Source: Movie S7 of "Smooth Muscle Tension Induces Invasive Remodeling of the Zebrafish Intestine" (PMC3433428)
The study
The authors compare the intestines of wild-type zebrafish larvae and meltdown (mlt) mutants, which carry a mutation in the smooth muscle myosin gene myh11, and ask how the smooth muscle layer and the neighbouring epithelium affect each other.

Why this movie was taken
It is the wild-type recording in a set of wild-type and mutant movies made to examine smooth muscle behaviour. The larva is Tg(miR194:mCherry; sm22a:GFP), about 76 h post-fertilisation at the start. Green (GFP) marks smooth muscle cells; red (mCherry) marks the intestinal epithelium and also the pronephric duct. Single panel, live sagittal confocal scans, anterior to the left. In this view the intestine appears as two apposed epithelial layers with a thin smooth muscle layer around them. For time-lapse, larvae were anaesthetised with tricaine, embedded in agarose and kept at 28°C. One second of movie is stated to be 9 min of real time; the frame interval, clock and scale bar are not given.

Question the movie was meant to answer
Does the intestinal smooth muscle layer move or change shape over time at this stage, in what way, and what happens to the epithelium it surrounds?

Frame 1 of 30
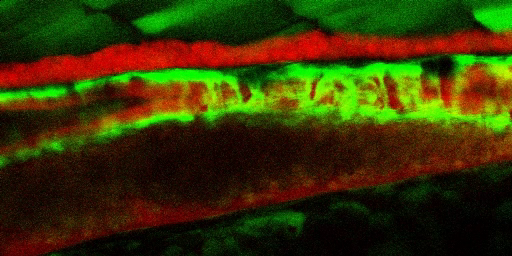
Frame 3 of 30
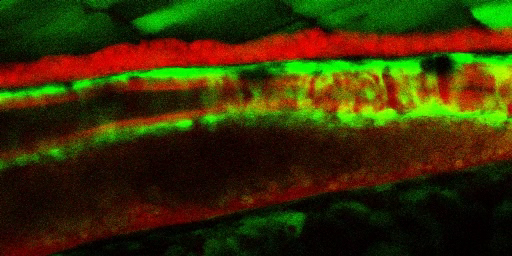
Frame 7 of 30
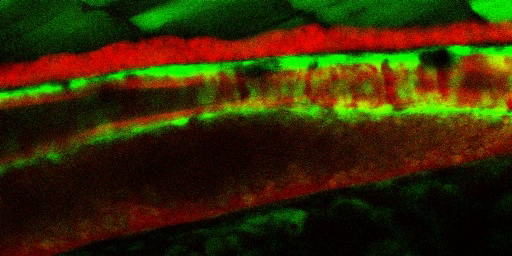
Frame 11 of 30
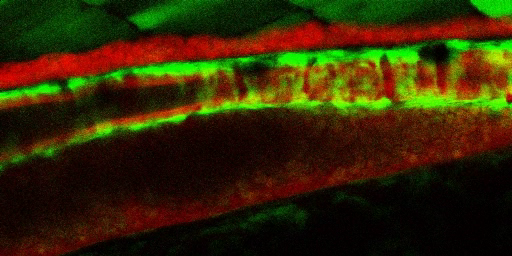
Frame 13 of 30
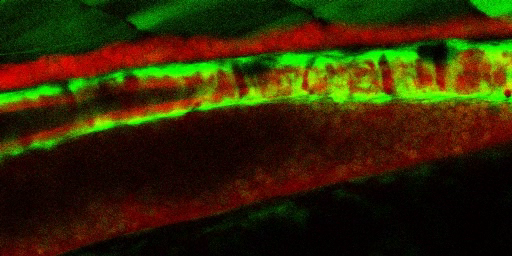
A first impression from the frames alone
Single-scan tightenings recur in the gut wall at frames 16 and 24, with frame 1 looking like the end of a third. Seen: at frames 16 and 24 the sm22a:GFP bands abruptly spread over the epithelium, the mid-gut walls draw together, the dorsal muscle separates from the pronephric duct, and the lumen line behind the anterior gut closes. Most of this reverses by the next scan. Frame 1 shows the same band pattern and relaxes by frames 2-3. The duct and body-wall muscle make no matching jump. Inference: these are brief, reversible circumferential contractions before mature peristalsis, each sampled once. Three sightings cannot establish a rhythm. A brief slip of the gut alone remains possible.

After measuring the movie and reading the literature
Brief gut-wall tightenings, already shown by the authors
In one 3-day-old zebrafish the gut changes abruptly in two single scans, as if squeezed, and mostly recovers by the next, and the paper itself already shows one of these moments as a contracted state of early peristalsis.

What cannot be tested comes first: this single-plane movie has no muscle calcium signal, no depth and about 3 min between scans, so contraction is an inference. The sample is two complete events and one partial event in one larva.

The gut of a wild-type larva at 76 h is expected to start moving, and the reader saw it tighten in isolated scans. Both named events, 2 of 2, are real: frames 16 and 24 differ from their neighbours in the gut but not in the duct, trunk muscle or yolk. Smooth muscle GFP spreads over the mid-gut while epithelial signal falls, the lumen dip fills (0.43, 0.87, 0.61 over frames 15-17; 0.48, 0.84, 0.57 over 23-25), and the dorsal wall drops 1-2 pixels. Frame 1 opens over frames 2-3 in a similar way, but its start was not recorded.

The claim that the walls draw together holds for 1 of 2 events. Frame 16 narrows by about 5 percent, anteriorly only. In the mid-gut both walls go ventrally, and at frame 24 outer width stays within about 1.4 SD of baseline. Frame 24 is also not an outlier by a second measure. Some of the GFP spread is probably a section effect.

I had read a two-way lengthwise movement as tissue squeezed out of a contracted segment. Landmark tracking supports anterior movement in 2 of 2 events but not the posterior half, where the two channels disagree. I therefore put contraction at about 70 percent and a slip of the gut at 20 percent.

Other movies do not decide it. No mutant movie shows a spike, but the test misses most inserted squeezes there (found in 4 of 10 and 0 of 10). The 72 h wild-type movie spikes often, together with its duct, so mainly from motion.

The paper already has the finding. It reports rhythmic peristaltic contractions from this movie, and Figure 6A-C shows 0, 27 and 45 min as contracted, relaxed and contracted. At 3 min a scan these are frames 1, 10 and 16, matching by eye. Only frame 24 and the one-scan duration are additional. Erratic contractions at 3 dpf are reviewed in PMC7859111, and calcium events in older larvae last about 40 s (PMC8821699).

One caution: most narrowing between panels B and C builds up over frames 10-16 and persists to frame 30, with slow changes in duct brightness and yolk texture. It does not cycle, may include focus drift, and two events cannot establish a rhythm.

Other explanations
(1) Gut slips, sideways out of plane or along its axis, with unchanged diameter: about 20 percent alone, and some shift probably accompanies any squeeze. For: both mid-gut edges go ventrally, little outer narrowing at frame 24, movement proven in one direction only. Against: lumen fills in both events and the anterior outer wall narrows at frame 16, although an off-centre section could mimic both. 
(2) Passive push from yolk or body-wall twitch: about 6 percent. For: yolk moved up to -0.9 px at frame 16. Against: about -0.2 at frame 24, no somite spike. 
(3) Whole-specimen or focus jump: about 4 percent. Against: no spike in duct, somite or yolk at 16 and 24. This does explain most of S9. 
(4) Bleaching, saturation, repeated frames: no support; changes reverse, saturated fraction is at most 0.006, no consecutive frames are identical.

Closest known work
Nearest: PMC3433428 (opened; the source), same movie, frames 1 and 16 already shown as contracted states. Left as new: only frame 24, the one-scan duration, and the caution that rhythm is not demonstrated by this movie. 
PMC7859111 (opened): review citing Holmberg 2003 for erratic spontaneous contraction waves before feeding at 3 dpf and regular contractions by 4 dpf; same phenomenon and stage, by video microscopy. Holmberg 2003 and 2007 were not opened. 
PMC8821699 (opened): circular-muscle calcium events 40 +/- 22 s long, mean interval 175 s, and weaker regular movements at 4-8 dpf; older larvae, fast sampling, bolus present for the timed events. 
PMC4892660 (opened): same laboratory, myh11 alleles and transit; no such early tightening in passages read. 
PMC8206791 (search abstract only): circular contractions in embryonic chick and mouse gut.

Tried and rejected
Lengthwise squeezing out of a contracted segment: proposed from flow, withdrawn because landmark tracking confirmed only the anterior side and the posterior slit disagreed between channels. Absence in mutants as evidence: withdrawn because the test found inserted 2 px squeezes in 4 of 10 and 0 of 10 trials; it found 3 of 10 even in S7 and 6 of 10 in S9, so smaller or drift-masked events in S7 could also be missed. S8 and S10 large deviations at frames 30-31 and 27-28 are one-way steps (low spike score), not reversals. Flow in S9 suggested converging walls at frame 28; edge tracing did not confirm it. Edge tracing failed at x20-60 for frames 8 and 10 (17 px) and S9's x420-480, so these were not used. Several landmark tracks in mCherry and yolk were unstable (SD up to 9 px) and not used. Phase correlation on the duct gave unexplained 1.7-1.8 px steps at frames 8 and 10, not used.

